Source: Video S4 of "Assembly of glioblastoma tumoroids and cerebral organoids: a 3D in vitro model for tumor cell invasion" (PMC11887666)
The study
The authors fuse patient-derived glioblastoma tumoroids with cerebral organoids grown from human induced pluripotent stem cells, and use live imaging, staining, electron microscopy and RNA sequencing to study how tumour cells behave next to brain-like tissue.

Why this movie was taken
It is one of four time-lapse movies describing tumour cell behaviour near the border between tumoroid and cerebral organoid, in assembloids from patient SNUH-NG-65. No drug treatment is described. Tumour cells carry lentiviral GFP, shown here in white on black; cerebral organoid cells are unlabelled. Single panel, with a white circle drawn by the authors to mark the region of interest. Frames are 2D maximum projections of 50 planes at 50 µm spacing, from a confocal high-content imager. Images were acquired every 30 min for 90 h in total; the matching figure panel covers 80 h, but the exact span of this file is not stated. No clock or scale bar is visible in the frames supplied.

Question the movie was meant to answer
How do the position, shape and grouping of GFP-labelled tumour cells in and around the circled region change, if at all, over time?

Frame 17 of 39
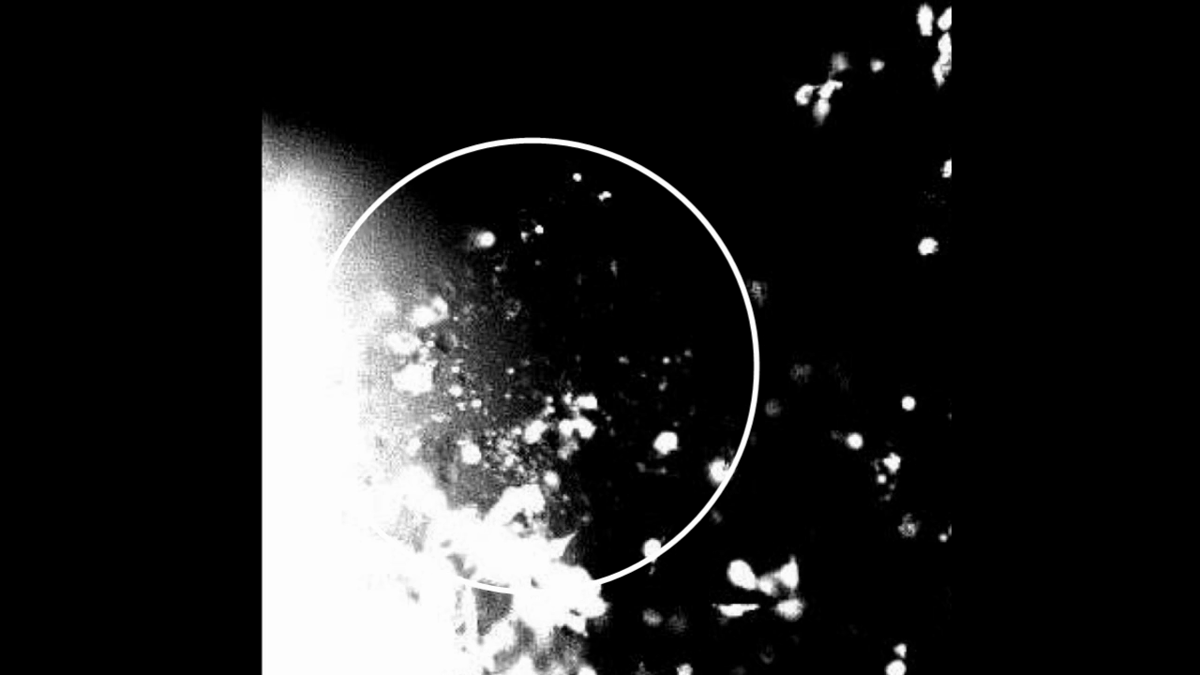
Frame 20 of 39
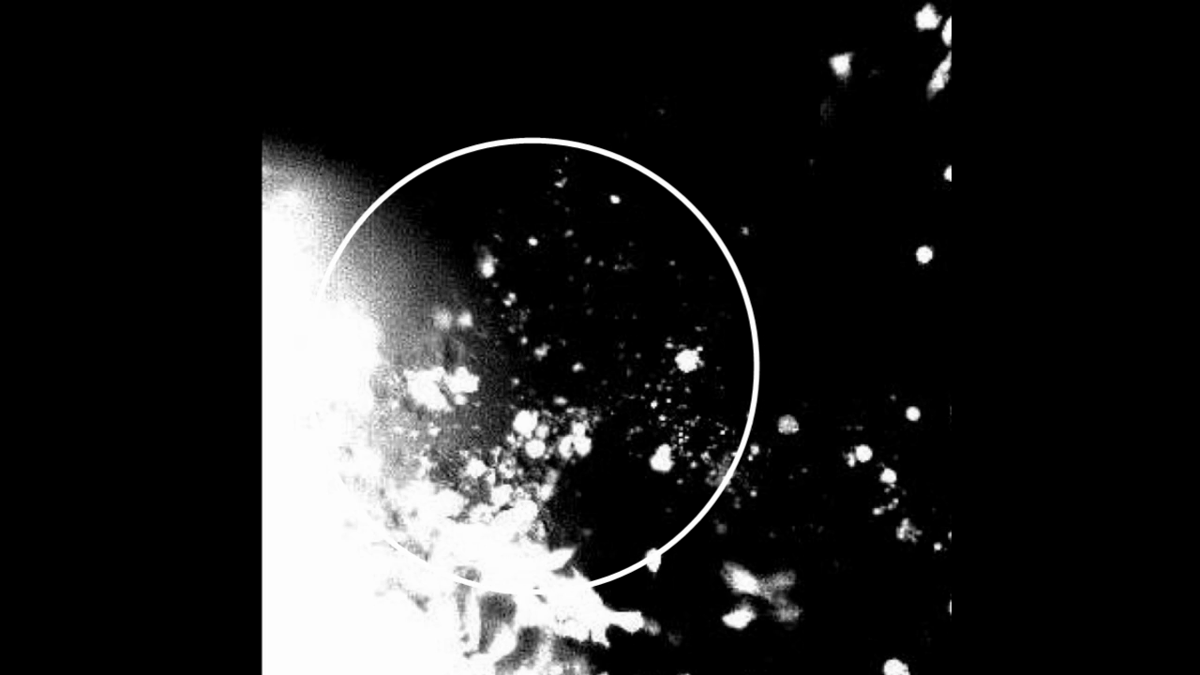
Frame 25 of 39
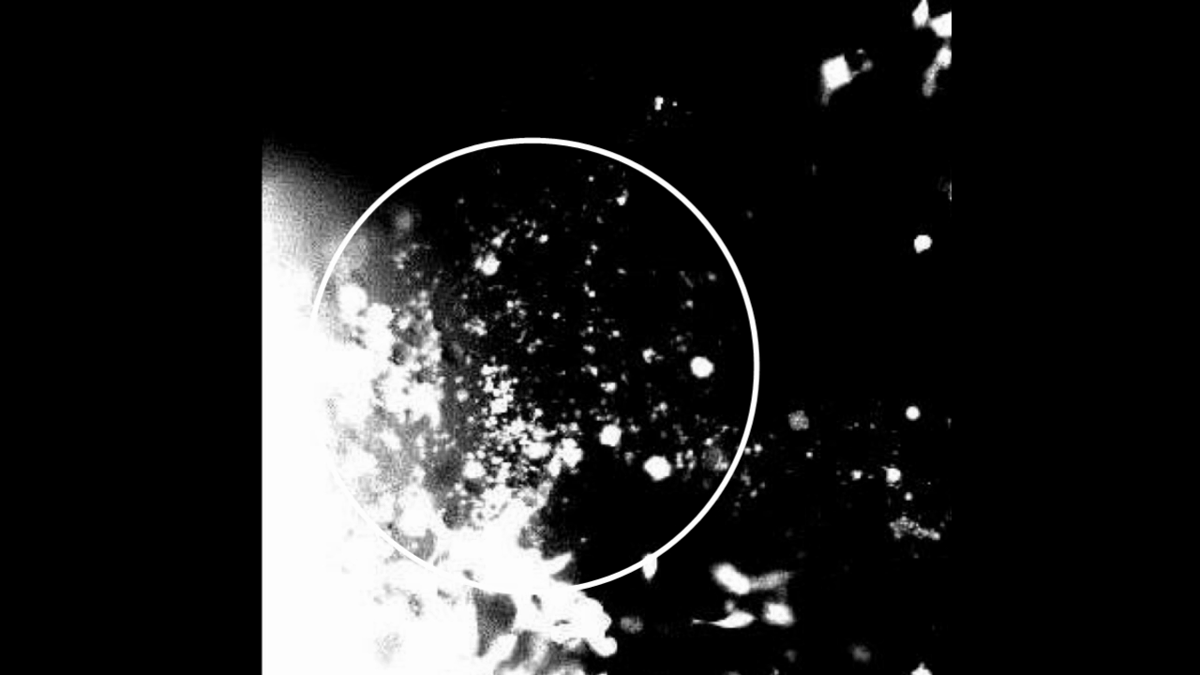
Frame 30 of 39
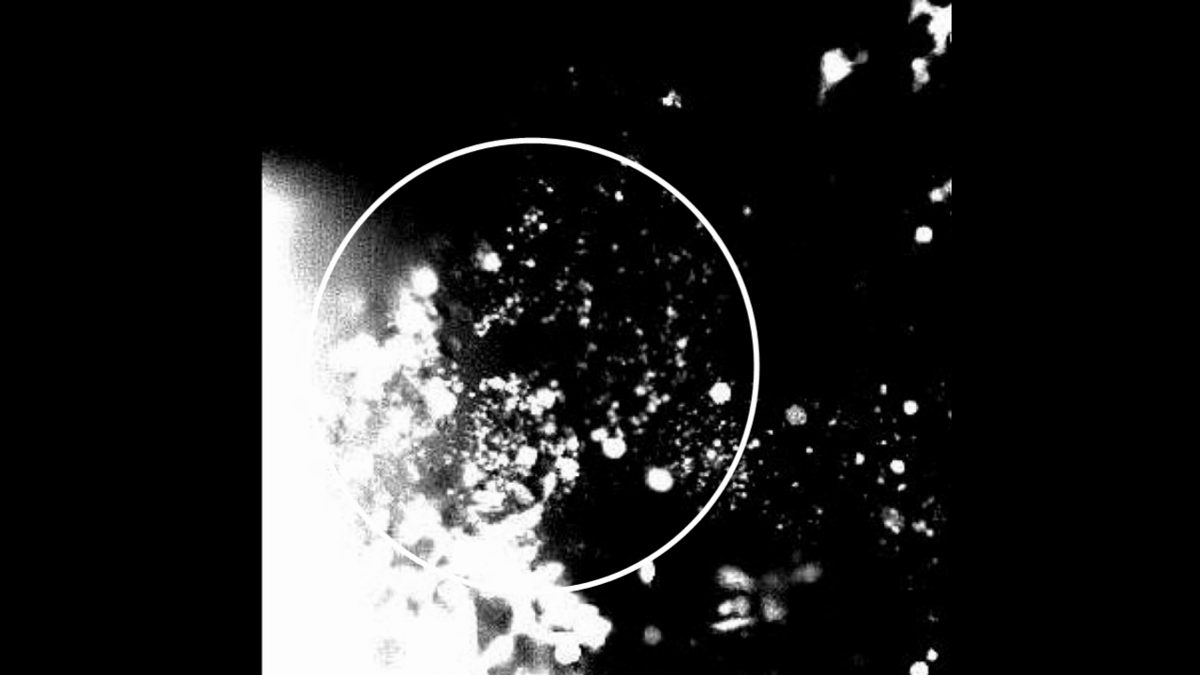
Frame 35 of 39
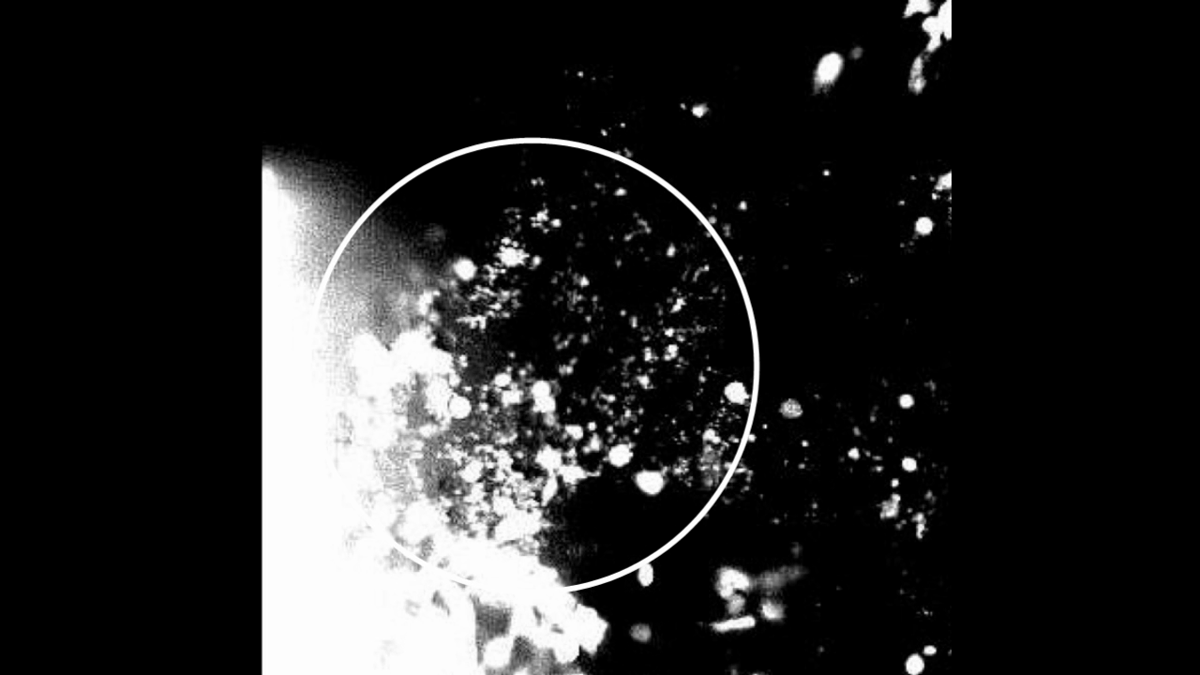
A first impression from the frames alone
Fragmenting tumour cells appear to end as persistent granular, cell-sized balls. Frames: at the far edge, a followed rounded cell gives way to beads and then a dim granular patch that stays in place to the end (19-39). On the lower far side a bright cell becomes clumpy (15-17), then a string of beads (19), then a granular ball that persists (about 24-39). A third, similar dim granular body beyond the far edge barely moves from 19 to 39. Established knowledge: apoptotic bodies usually disperse or are cleared, and phagocytes that hold labelled debris look granular. Inference: the debris may be held together by matrix or taken up by an unlabelled organoid cell, glial or microglia-like. Vacuolated but living tumour cells are an alternative. The repeated outcome is more notable than one isolated case.

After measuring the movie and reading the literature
One of three grainy bodies follows cell break-up
In one movie of brain tumour cells beside brain-like tissue, three dim grainy cell-sized bodies persist, but only one of the three appears where a bright cell had just faded into beads, so a shared ending of dying cells as packaged debris is not supported, and neither death nor packaging was tested.

The first reader saw three places where breaking tumour cells seemed to end as persistent granular balls, perhaps held by matrix or swallowed by an organoid cell. All three bodies exist. The proposed history fits one of three. Death, engulfment and depth were not tested and cannot be tested with this file.

Only 24 of 39 frames are distinct. At the circle's far edge (A), a bright rounded cell fades through frames 17-20 amid faint beads, and a patch stays within about 15 px in 11 later distinct frames. This matches the report. However, the patch's texture rises late, as beads multiply around it, so part of its grain may be overlap.

On the lower far side (B), the order is wrong. A dim ball is already present in frames 10, 12, 14, 15 and 17, while the bright cell that becomes clumpy lies about 74 px away in frame 15. In frame 19 the bead string and ball coexist. The string did not make the ball, although it may have added to it, and the ball's own origin is unknown. The links are by eye. B is above the dim-cell median texture in 13 of 18 frames but above the 90th percentile in only 3.

The third body (C) is a round dim spot that stays nearly still. Its texture is below the dim-cell median in 13 of 13 frames, and no break-up is seen before it. An ordinary dim or out-of-focus cell is the simplest reading.

No other movie clearly shows the sequence (0 of 3). In Video S3 one cell goes smooth, spiky and smooth again, so a knobbly outline need not mean death. In Video S2 a grainy patch follows bright cells in a crowded spot; this could be a repeat but cells could not be followed.

Imaging limits are severe: 50 µm between planes, flattened, clipped bright cells, and faint signal lost in straight-edged blocks.

The paper calls this 'explosive' invasion and does not mark granular bodies in Fig. 2D. The authors state that they found no CD45, CD3 or CD68 cells, against microglia. The nearest opened work shows astrocytes storing engulfed corpses for at least three days in culture (PMC3312890); nothing here shows a surrounding cell.

I commit to ordinary, separate causes (about 75%), chance overlap about 13%, and organoid-cell engulfment about 10%. Finer planes, an organoid label and a caspase reporter would settle it.

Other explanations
1) Engulfment by an unlabelled organoid cell (progenitor or astrocyte-like), about 10%. For: cultured astrocytes gather corpses and keep them undegraded for at least 3 days (PMC3312890). Against: order fits 1 of 3; no label or membrane seen. 
2) Microglia-like phagocyte, about 2%. For: microglia arise in some organoid protocols (PMC6177485). Against: no CD45, CD3 or CD68 staining and no immune signature, as the authors state. 
3) Chance overlap of beads in projection, about 13%. For: 50 µm z-step; A becomes more textured as beads multiply. Against: minimum smoothed signal over f22-39 ranks at the 98.7th percentile or higher for all three, a weak test because bodies were picked for being bright. 
4) Living blebbing or vacuolated tumour cells: an alternative for B and C inside the ordinary explanation. For: 1 S3 cell clearly reverses and the authors describe blebbing amoeboid cells. Against: no comparable full return to smooth was identified for B. 
5) Compression and clipping: shape the grain and hide faint beads, but do not explain bodies that move slowly and persist.

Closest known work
PMC3312890 (opened), nearest: mouse astrocytes in culture gather and engulf dead cells and store them undegraded for at least 3 days. Same: corpse material held in place. Differs: labelled and EM-proven engulfment, scratch injury, no tumour. What is left as new: one body (A) in a glioblastoma assembloid, with engulfment untested. 
PMC6177485 (opened): microglia arising and phagocytosing in cerebral organoids; differs because the source paper reports no CD68 cells. 
Not opened, abstract only: PMC5124743 (zebrafish microglia and glioblastoma), PMC9592609 (astrocytes clear microglial debris), PMC7928227 (glioblastoma cells in organoids). No paper on the fate of tumour-cell fragments in assembloids was found in 8 title-and-abstract searches, which is a limited search.

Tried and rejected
Grain-pattern correlation: rejected, since a bright control scores 0.91-0.95 from its outline. The automatic tracker jumped for A (to the circle line) and C (to a bright neighbour, f37-39); positions were then set by hand, so links are judged by eye. A check controls include body B itself in f10-17 and some very dim noise-limited spots, so their range is approximate and can hide true grain in B. The percentile test is biased towards bright bodies. Bead counts in the lower right zone rise from 8 to 80 peaks but block-wise loss of faint signal makes them unsafe as absolute numbers. My earlier wording that B 'never returns to smooth' and that all ranks reach the 99th percentile went beyond the data and is withdrawn.

